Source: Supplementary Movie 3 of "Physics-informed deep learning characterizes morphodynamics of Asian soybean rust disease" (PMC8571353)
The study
The authors image Phakopsora pachyrhizi, the fungus that causes Asian soybean rust, germinating in vitro in a DMSO control or in one of several compounds, and use machine learning and biophysical models to describe how its shape changes over time. On a leaf, a spore grows a germ tube, which then penetrates the plant.

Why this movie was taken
It is one of a small set of time-lapse videos, one per compound, that follow individual fungi to complement large sets of fixed, stained snapshots. Here the spores are in compound B, PIK-75 hydrochloride, at 3.3 mg/L (label: PIK-75 3.3 ppm). No stain or fluorescent marker is used; the single greyscale panel shows whole fungi. Imaged with a JuLI Stage recorder at x10, 20 °C, one frame every 3 min, starting 60 min after mixing with the compound. The printed clock counts from the start of filming (0) to 16 h. Scale bar 250 µm.

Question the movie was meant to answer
How do the shape and growth of individual spores and any germ tubes change over time in this compound?

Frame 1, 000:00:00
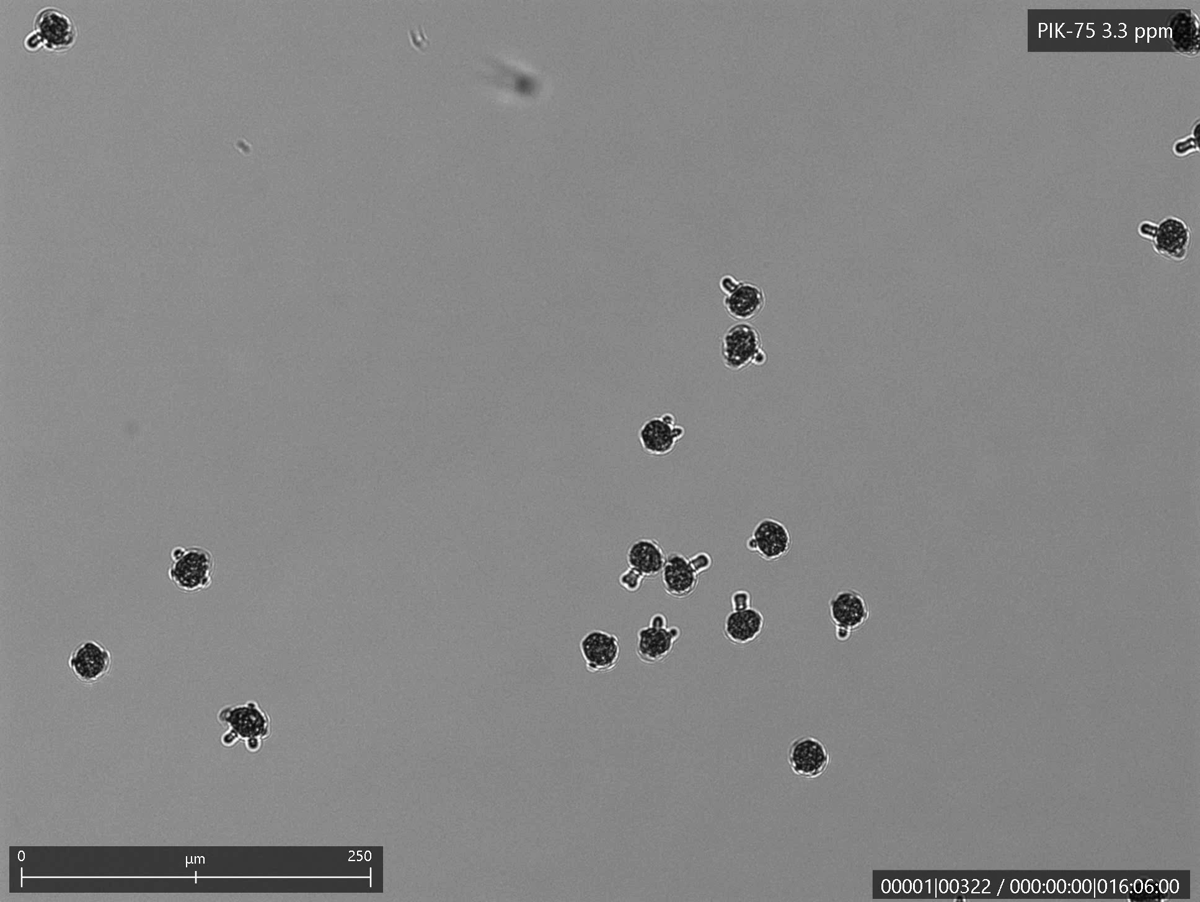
These are urediniospores of the rust fungus, single cells packed with lipid and other reserves inside a rigid wall with several thin germ pores. On wetting, a spore normally pushes a germ tube out through one pore. Turgor drives the expansion, while secretory vesicles carried along the cytoskeleton deliver membrane and wall enzymes to the tip, keeping growth polarised. Cytoplasm then moves into the tube, and on a leaf the tip forms an appressorium that penetrates the epidermis. PIK-75 is known as an inhibitor of mammalian PI3-kinase p110α, with other kinase targets. Its target in this rust is not shown here, so the movie asks which steps of this growth programme still work in its presence.

One hour after mixing, germination has already begun: most spores have breached their wall, but the outgrowths are only about 5–15 µm long, less than a spore diameter. Several spores have opened two or more sites, and one carries about four, so a single dominant tube has not yet been established in them. Some tips are blunt or slightly swollen, and one looks two-lobed, possibly an early sign of weak polarity. The spore bodies remain dark and granular, so most of their contents have probably not yet moved out.

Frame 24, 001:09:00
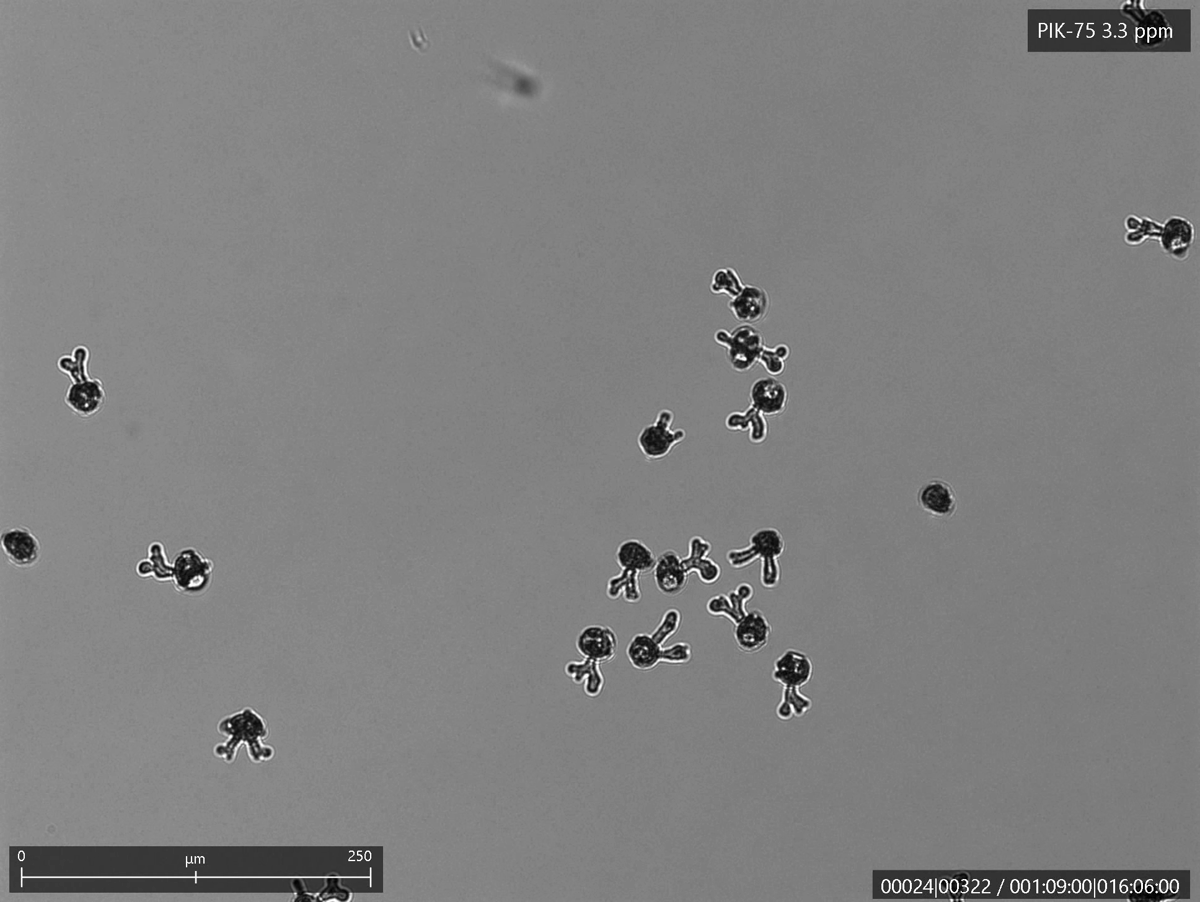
The germlings are still expanding, but they are failing to keep one growth site at each tip. In most, a short, straight tube first blunted and flared, then became two-lobed, and the lobes grew into separate arms, giving a Y. One spore went from a new bud to a fork in roughly 45 min, so the two-lobed tip noted earlier was probably an early stage of this. Each growing arm keeps a rounded tip, so wall delivery continues, probably because the apical vesicle supply split into two competing centres. Most tubes are only about 20–35 µm long. At the same clock time in the paper's DMSO movie, each germinated spore carries one smooth, unforked tube, mostly 60–80 µm long. Forking and short tubes therefore go with the treatment, although this is one field per condition.

Four germlings have already failed, each abruptly. Within one 3 min interval the spore body contracts and darkens and its tubes narrow: the isolated one at 0:21–0:24, the many-sited one at the far left at 0:42–0:45, and two in the central group together at 1:03–1:06. Their projected area falls by roughly 6–14%, too fast for gradual slowing and most simply read as turgor loss, possibly death.

In the others, one outlet is usually favoured, and clear patches have opened in many spore bodies, probably vacuoles expanding as cytoplasm and reserves leave.

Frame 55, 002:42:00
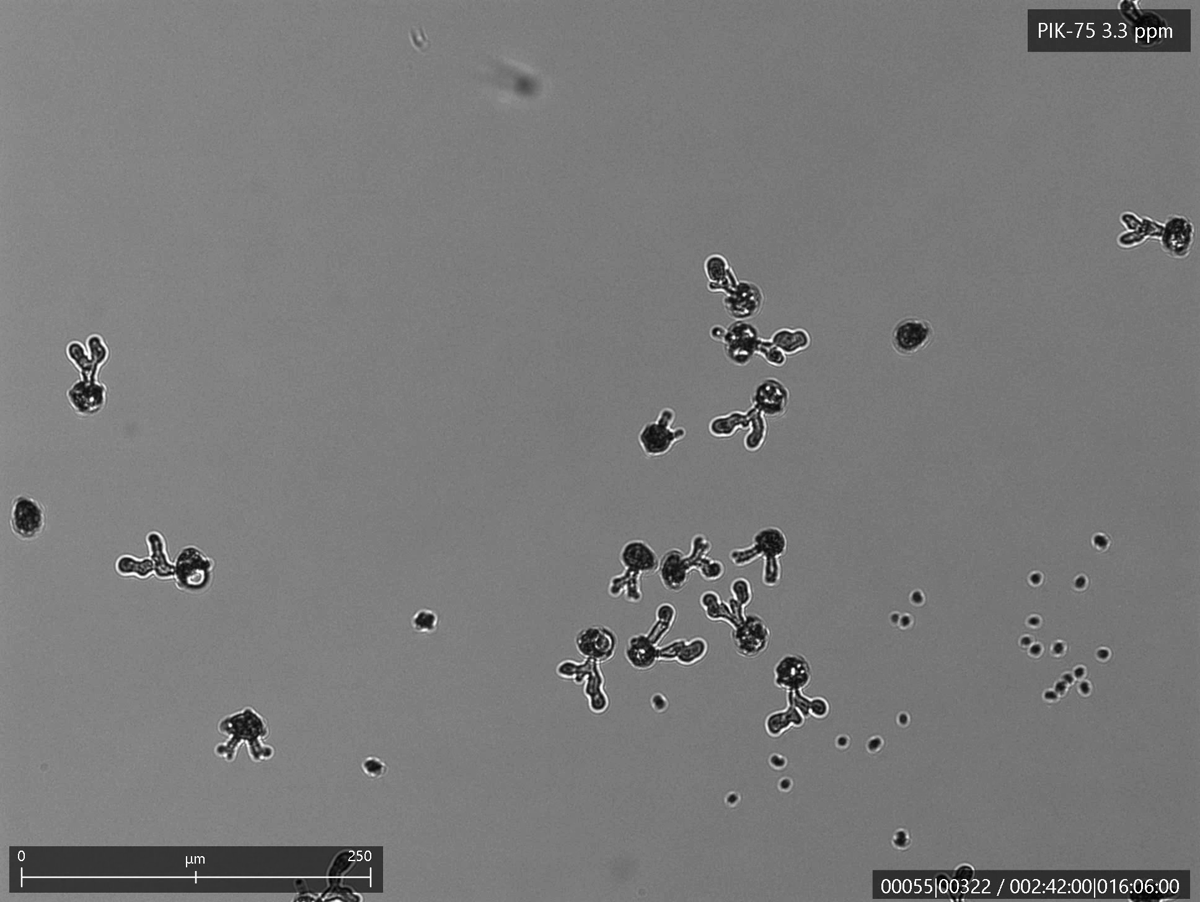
The population is now splitting into germlings that keep growing, but with loose tip control, and germlings that have collapsed. In the growers, the arms gained only about 10–20 µm in an hour and a half, and many widened into rounded clubs, some with a constriction behind. Wall expansion is probably spreading over the apex instead of staying in a narrow zone. Appressorium-like differentiation could also round a tip, but nothing here shows that it is functional. In the paper's DMSO movie, by contrast, tubes stay narrow behind the tip and several already end in a round cell at this time. Competition between arms is partly resolving: in the uppermost germlings of the central group, one arm enlarges while its sister stalls.

The four germlings that contracted earlier have not changed. A fifth, in the central group, joins them between 1:36 and 1:39: within one 3 min interval its lobes narrow and its clear patches disappear. So fast a change again fits loss of turgor, and possibly death, better than a gradual arrest. Two ungerminated spores drift, so they remain unattached.

The small bodies arriving mainly after 2:12 show no visible origin in the germlings; they may be settling particles or other cells.

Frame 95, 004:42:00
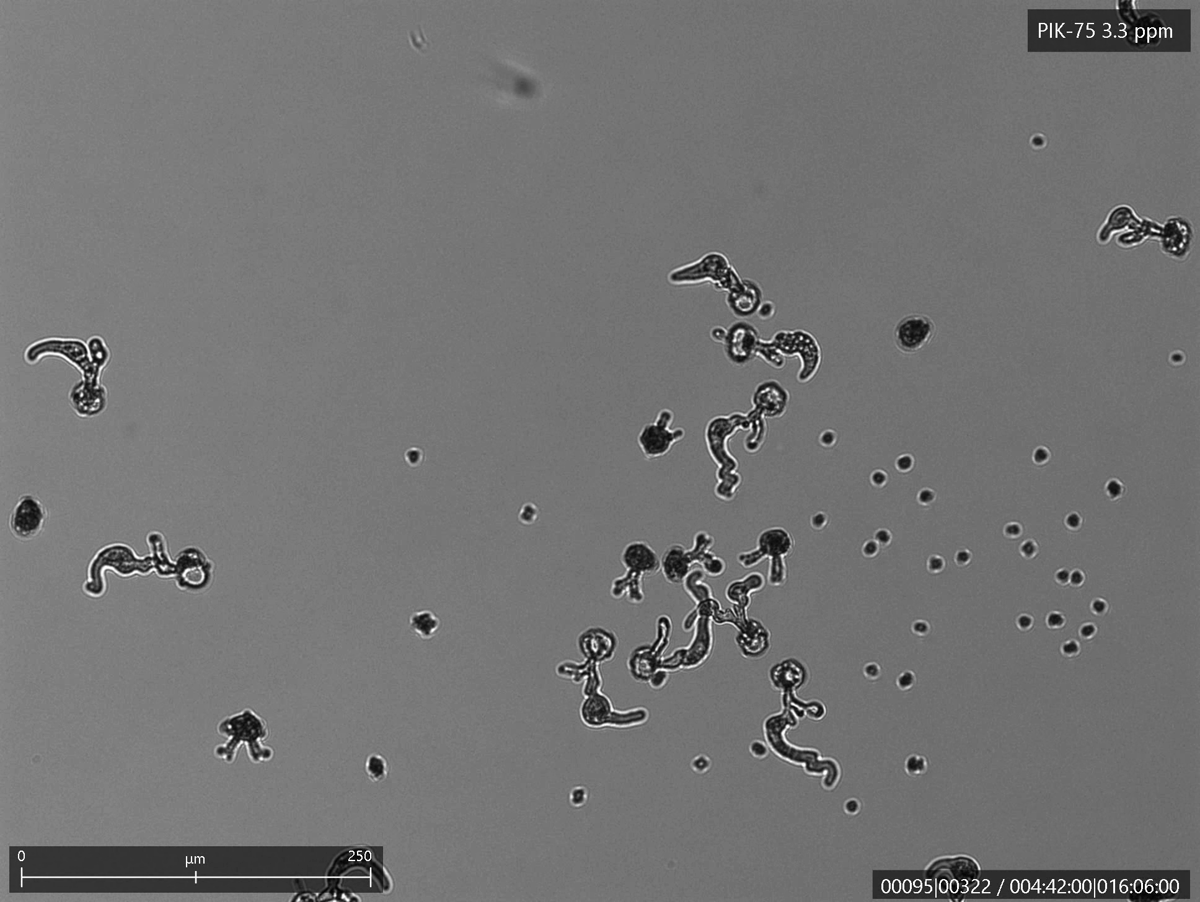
The growers have regained directional growth, so the swelling of their tips was largely a transient loss of focus rather than lasting failure. Competition has mostly resolved: one arm typically adds roughly 30–60 µm while its sister stalls. The winning clubs taper into narrower tubes, as expected if vesicle delivery refocuses on a smaller apex. Steering remains unstable: many tubes curve, and some tips turn wavy after about 4:00, probably as the growth centre wanders. In the lowest-left germling of the central group, a rounded swelling sprouts a thin side tube around 4:03–4:21. It may be appressorium-like, but a repolarised club fits equally well.

Growers' spore bodies clear further, consistent with cytoplasm moving into the tubes. One winning arm stops lengthening after about 4:03 and becomes strongly vacuolated. Two neighbouring germlings meet near 3:42 and grow on; fusion cannot be distinguished from overlap. The dark, stalled germlings remain unchanged, supporting lasting arrest.

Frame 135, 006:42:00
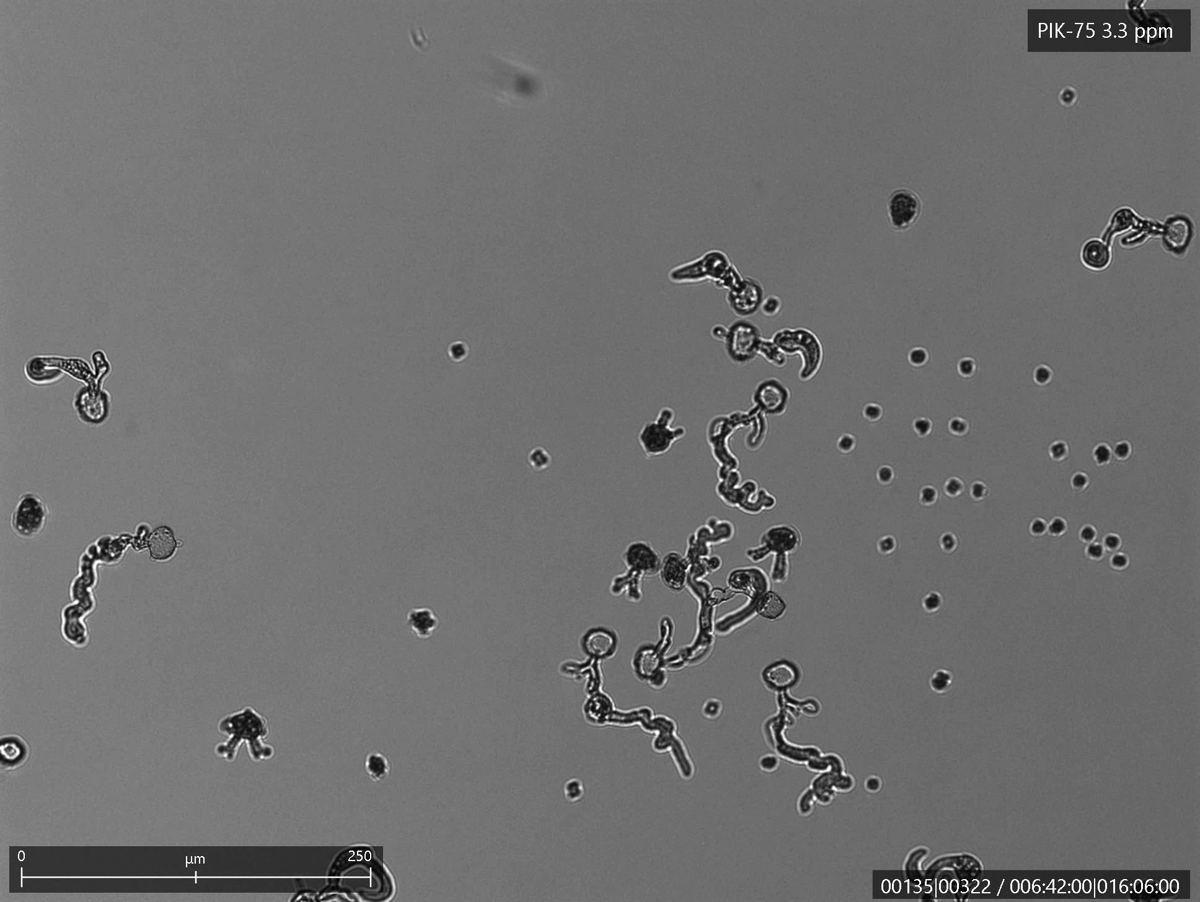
The strongest growers are now living almost entirely in their tubes. They add roughly 40-60 µm while their spore bodies clear, and two of those bodies, one at the far left and one in the central group, fade to pale shells, so cytoplasm and reserves have probably moved to the advancing ends. Elongation therefore still works, but steering does not: successive bends leave zigzag, knobbly tubes, and some ends curl or carry side lobes. The growth centre probably keeps shifting off-axis; surface contact could add to this. The side tube from the rounded swelling in the lowest-left central germling zigzags, then runs straight, which makes that swelling more likely a repolarised club than a finished appressorium.

At the far right, one tube lengthens, then rounds up at its tip by about 5:42 and stays spherical. This is the best appressorium candidate so far, although no septum or penetration is visible. The two uppermost central germlings have nearly stopped, and the dark ones remain arrested.

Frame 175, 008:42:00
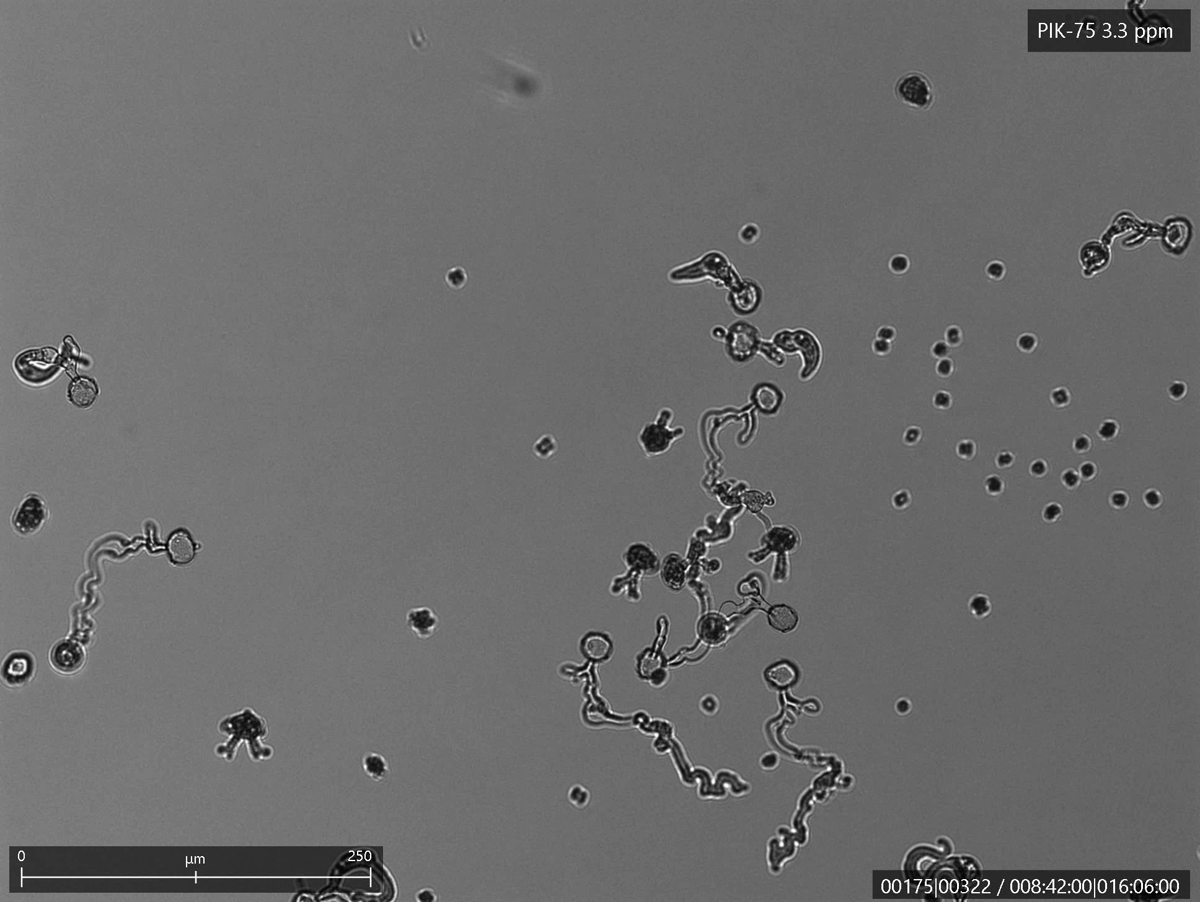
At least two growers have switched from tip extension to building a terminal, appressorium-like cell. In the lower germling at the far left, the tip rounds up by about 7:33. It then enlarges and darkens to a sphere about 23 µm across while the tube behind it pales. In the central group, the tip beside the fading spore rounds similarly and its broad arm empties. Cytoplasm has therefore probably moved into the end cell, usually to be sealed off by a septum, which is not resolved here. The paper's DMSO germlings end in the same round, dense cells above emptied tubes, and nearly all had them by 4:42, so the step is delayed here but not blocked by poor steering. Penetration cannot be tested without a host. The far-right sphere darkens and by 7:42 carries a small nub, perhaps a peg or renewed growth.

Other tubes keep zigzagging, adding roughly 45 µm as contents follow the tip. The lowest-left central germling's rounded swelling empties too, further weakening an appressorium reading. Just above the central group, one tip widens and turns pale by about 8:00. From 8:12 it puts out a process much thinner than the tube, which reaches a dark germling within about half an hour. It could be a peg-like outgrowth from a terminal cell or simply a narrower branch. The dark germlings remain unchanged.

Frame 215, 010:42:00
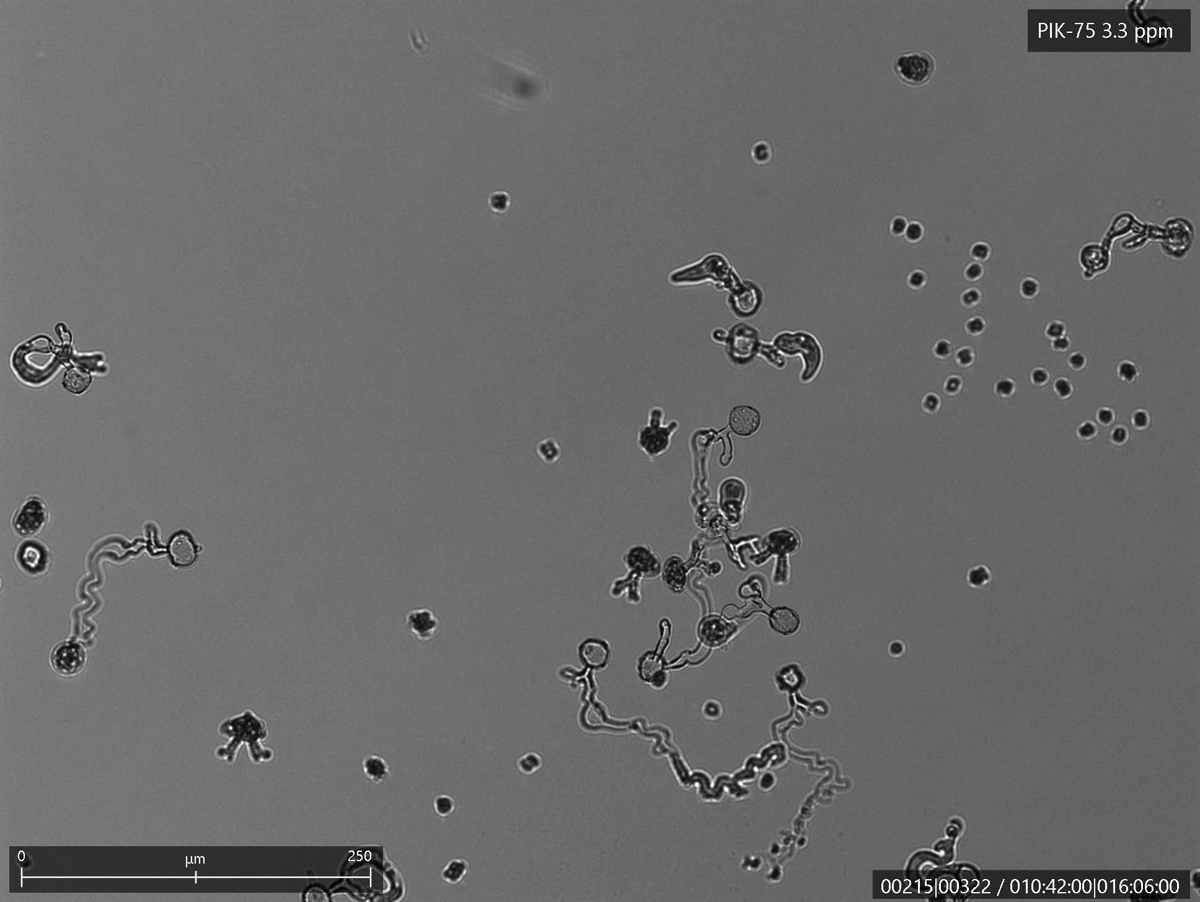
Sudden collapse now reaches a long, vigorous germling. In the lower-right germling of the central group, the distal tube is full and still growing side lobes at 9:51. By 9:54 it is a pale ghost with clumped remnants, and by 9:57 its spore body has shrunk to an angular outline. Loss within one 3 min interval without a terminal cell fits turgor collapse, probably with wall rupture. The early failures were equally abrupt, so a shared weakness of wall or membrane is possible. Its long-growing neighbour zigzags onward about 40 µm and meets it at about 9:54–9:57, on the already emptied part of the tube, well away from the dense tip. Contact and collapse nearly coincide, but nothing shows that one caused the other.

Just above the central group, another terminal cell is probably forming where two tubes tangle. A dense body swells there from about 9:15, projects as an oblong by 9:42 and then holds its place, while one incoming tube pales and the other germling's spore fades. It therefore grew in place, although its parent tube is not resolved. Nearby, the thin process forks by about 9:27 and keeps lengthening.

The far-left and central terminal spheres barely enlarge but keep granular contents above emptied tubes, consistent with sealed end cells. The looped far-left germling still extends: its leading end has curled past its spore and become two-lobed. The small bodies only drift.

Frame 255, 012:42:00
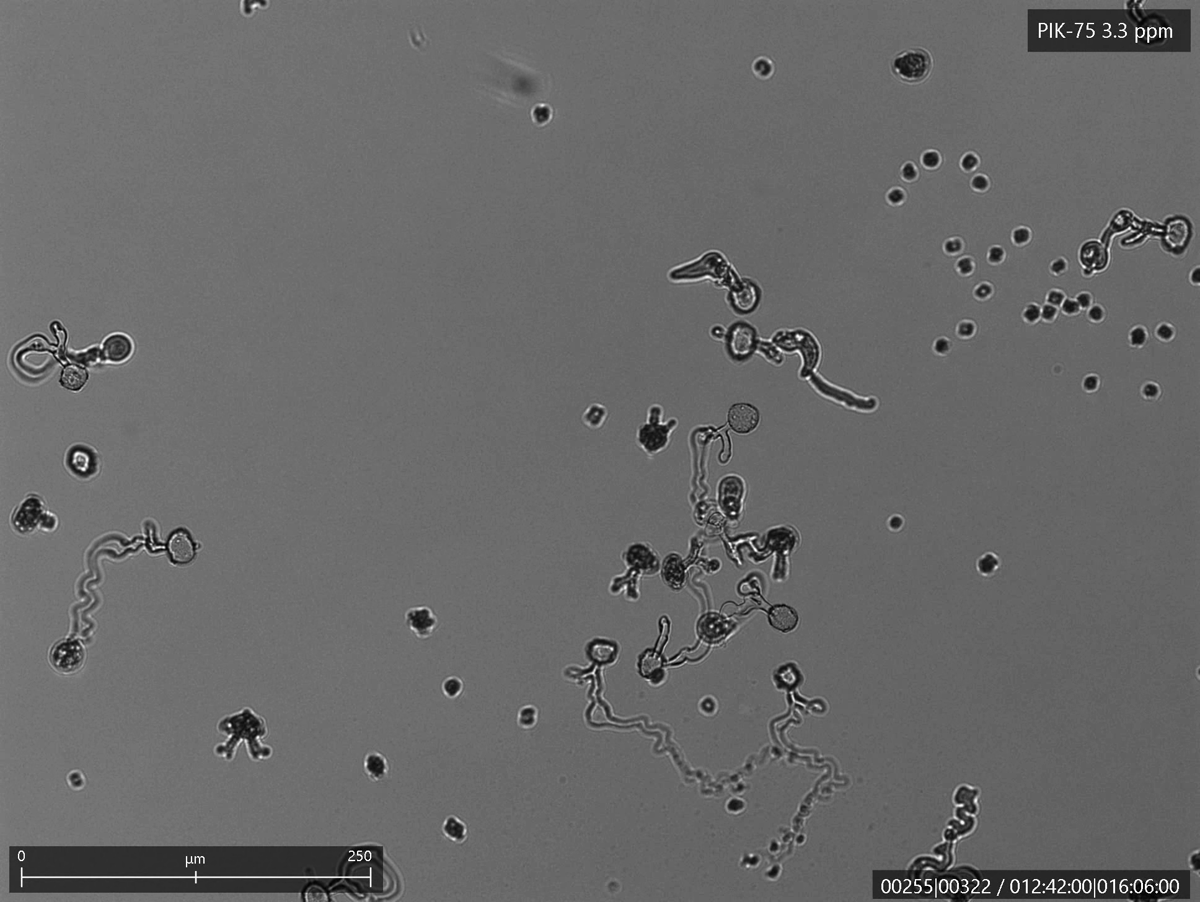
Three fates are now playing out side by side: collapse, late differentiation and resumed growth. The long-growing germling in the central group loses its dense contents between 10:42 and 10:45, leaving a pale tube with scattered dark remnants. This fits abrupt loss of turgor or membrane integrity, just as in its neighbour. It had been touching that emptied neighbour for about 45 min, so contact did not trigger immediate failure; delayed damage or independent rupture are both possible.

The looped far-left germling's leading end rounds up by about 11:45 and reaches roughly 20 µm while the loop pales. Cytoplasm has probably moved into another appressorium-like end cell.

Above the central group, the hooked club of the second germling sends out a nub at about 11:06, then a tube narrow at its base and about 50 µm long by 12:42. Its tip had not advanced for nearly seven hours, so its earlier apparent stop was a long pause, with polarity later re-established. The narrow exit could resemble a penetration peg, but a repolarised club fits too. Expanding clear space inside the club suggests contents are following the tip. The earlier terminal cells keep their outlines, although the far-right one clears inside, and the dark germlings barely change.

